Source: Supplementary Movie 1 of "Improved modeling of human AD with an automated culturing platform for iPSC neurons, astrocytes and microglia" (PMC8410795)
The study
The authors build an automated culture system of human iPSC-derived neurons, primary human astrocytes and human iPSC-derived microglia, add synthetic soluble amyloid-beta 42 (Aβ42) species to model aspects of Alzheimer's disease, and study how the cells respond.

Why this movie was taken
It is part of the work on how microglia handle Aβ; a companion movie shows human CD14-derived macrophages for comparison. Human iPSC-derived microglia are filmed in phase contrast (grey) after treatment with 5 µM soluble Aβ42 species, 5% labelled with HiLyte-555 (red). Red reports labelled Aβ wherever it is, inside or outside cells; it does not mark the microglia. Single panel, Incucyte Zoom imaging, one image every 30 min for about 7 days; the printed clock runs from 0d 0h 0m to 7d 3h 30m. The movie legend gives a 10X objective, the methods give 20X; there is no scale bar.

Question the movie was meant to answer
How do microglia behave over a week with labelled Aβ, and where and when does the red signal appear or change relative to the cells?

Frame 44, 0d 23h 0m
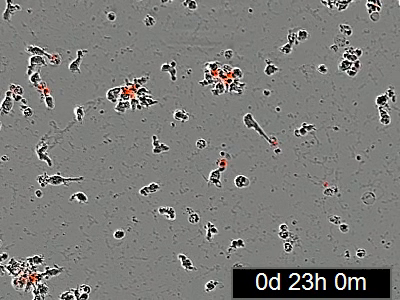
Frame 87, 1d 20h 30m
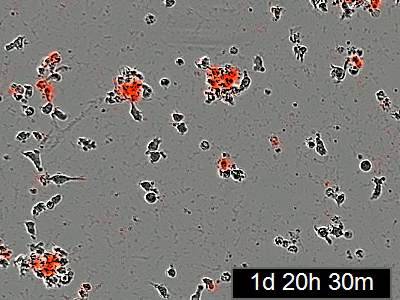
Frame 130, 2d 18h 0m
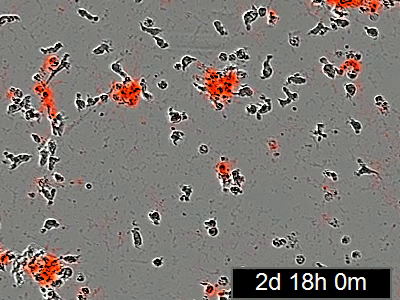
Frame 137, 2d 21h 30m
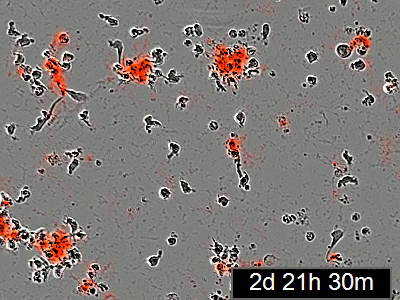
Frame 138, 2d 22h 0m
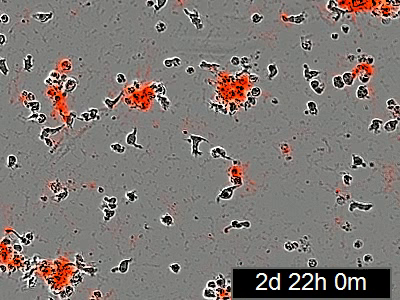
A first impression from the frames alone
Of two neighbouring immobile bodies, one becomes coated with Aβ and the other stays unlabelled all week. Seen: from about 0d 16h a small round body keeps nearly the same offset from the haloed body until 7d 3h 30m and never gains a clear label. Its neighbour carries label by 0d 16h to 0d 23h and grows a halo. The plain body is also not removed, although microglia repeatedly pass and touch it. Inference: being immobile, or just presenting a cell surface, is not enough to seed Aβ. The seeding body may expose something specific, such as phosphatidylserine, released DNA, a ruptured membrane or a pre-existing aggregate. The plain one may be alive and quiescent, or dead and lacking both eat-me and Aβ-binding signals.

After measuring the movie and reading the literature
Plain cell stays dim; labelled neighbour was microglia-attended
One rounded cell beside a growing amyloid-beta deposit stays nearly unlabelled for a week, but the deposit did not start as a matching motionless body, and two other plain rounded bodies in the same field did become labelled, starting while microglia were touching them.

Missing test first: nothing here marks cell death, exposed membrane lipids or exocytosis, and microglia cannot be removed from the film. Cause is untested.

The first reader saw two neighbouring motionless bodies, one coated with Aβ and one plain all week, and inferred that the coated one exposes something special. The plain body is real. After registration it is one object from frame 17 to the end, moving only a few pixels, and microglia never remove it. It ends at about 11 in displayed red against about 122 for its neighbour.

Two parts of the description fail. The plain body is dim and not blank: the authors' panels of this field show it faintly pink from 13 h, from weak dye or autofluorescence. And the pair was never matched. The haloed site was bare floor as late as frame 22; red and a dark body appeared at frame 24 with a microglial cell there.

A further check went against my own first reading, that inert rounded bodies simply do not take part. Two other plain rounded bodies in this field did become labelled. Each had been moving, settled, and turned red while a microglial cell touched it, at frames 31-32 and 35; on one the red began off-centre. So plain bodies can be labelled.

What differs is early attendance. Over matching 32-frame windows the two labelled bodies were touched in 10 and 20 frames, and the plain body in 1 each time. All 3 labelled spots examined frame by frame had a microglial cell there when red began. Against a simple contact rule, the plain body was later touched for up to 4 h with no gain in red, although deposits had by then stopped gaining red, so Aβ may have been used up. Among 15 early red spots found automatically, 2 began on apparently bare floor. Microglia also gather at deposits, so contact may follow label. A difference in surface, the first reader's idea, therefore stays open at about 25%.

Plain bodies that stay dim are common: 10 of 11 others here ended nearly as dim, the eleventh matching its red surroundings, and 6 of 6 in the macrophage movie, though all were picked by eye as plain.

The general picture, microglia gathering Aβ and building deposits, is the source paper's own, and microglial transport of Aβ is shown in mice (PMC8737330). What is left is a small single-body detail from one movie. Tracking all rounded bodies with annexin V and a membrane-permeability dye, with and without microglia, would test it.

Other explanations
R1 (first reader): bodies differ in surface (phosphatidylserine, DNA, rupture, earlier aggregate). Partly revived: 2 plain bodies did become labelled while this one did not, even when later touched for up to 4 h. Against, for the named pair: the haloed spot had no bare body beforehand. No marker exists to test it. About 25%, and compatible with attraction of microglia to that surface.
R2: a microglial cell died or shed material with its Aβ at the haloed spot. For: a dark body remains there from f24; the route is discussed in PMC11621353. Against: no death seen at 30 min intervals. About 25%, overlapping the best explanation.
R3: display artefact. For: scaled overlay; plain body pink in Suppl. Fig. 8B. Against: in the same panels the haloed spot is far brighter. About 5% for the difference.
R4: small fixed debris about 10 px above the haloed spot anchored it. Present from f1; it does not redden first. About 10%.
R5: plain body alive and quiescent. Unchanging for about 6.7 days; no viability dye. About 15%.
Its faint pink may be autofluorescence or passive dye: 5 of 6 granular bodies in movie 2 are 2.4-8.3 above background at 0 h, although display gain drifts there.

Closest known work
PMC8410795 (source, opened): nearest. Same cells and field; microglia take up Aβ and build extracellular plaques. It does not follow single rounded bodies.
PMC8737330 (opened at passages): two-photon imaging shows microglia carrying Aβ to a laser lesion, where plaques build up; fewer deposits when microglia are depleted. Same idea of microglial transport, in mouse brain; no comparison of labelled and unlabelled bodies.
PMC11621353 (opened at passages): microglia seed early plaques; cell death as a possible source of seeds.
PMC7725705 (review, opened at passages): microglia and Aβ fibrils; no single-body imaging.
Left as new: only the single-body detail, that 2 plain rounded bodies gained label while touched by microglia and 1 neighbour, rarely touched early, did not. Searches on Aβ binding to dead cells found no match.

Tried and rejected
My earlier claim that inert rounded cells do not take up label is withdrawn: 2 of 2 followed labelled bodies were plain first. Replacement of the plain body by other cells: rejected. Automatic ring-template census: only 2 hits per window, missing visible bodies, not used. Contact counts at the haloed spot (24/32 early, 264/293 later) are inflated by dark material lodged there and are not relied on. No consecutive frames were duplicated; stage jumps up to about 40 px were registered out.

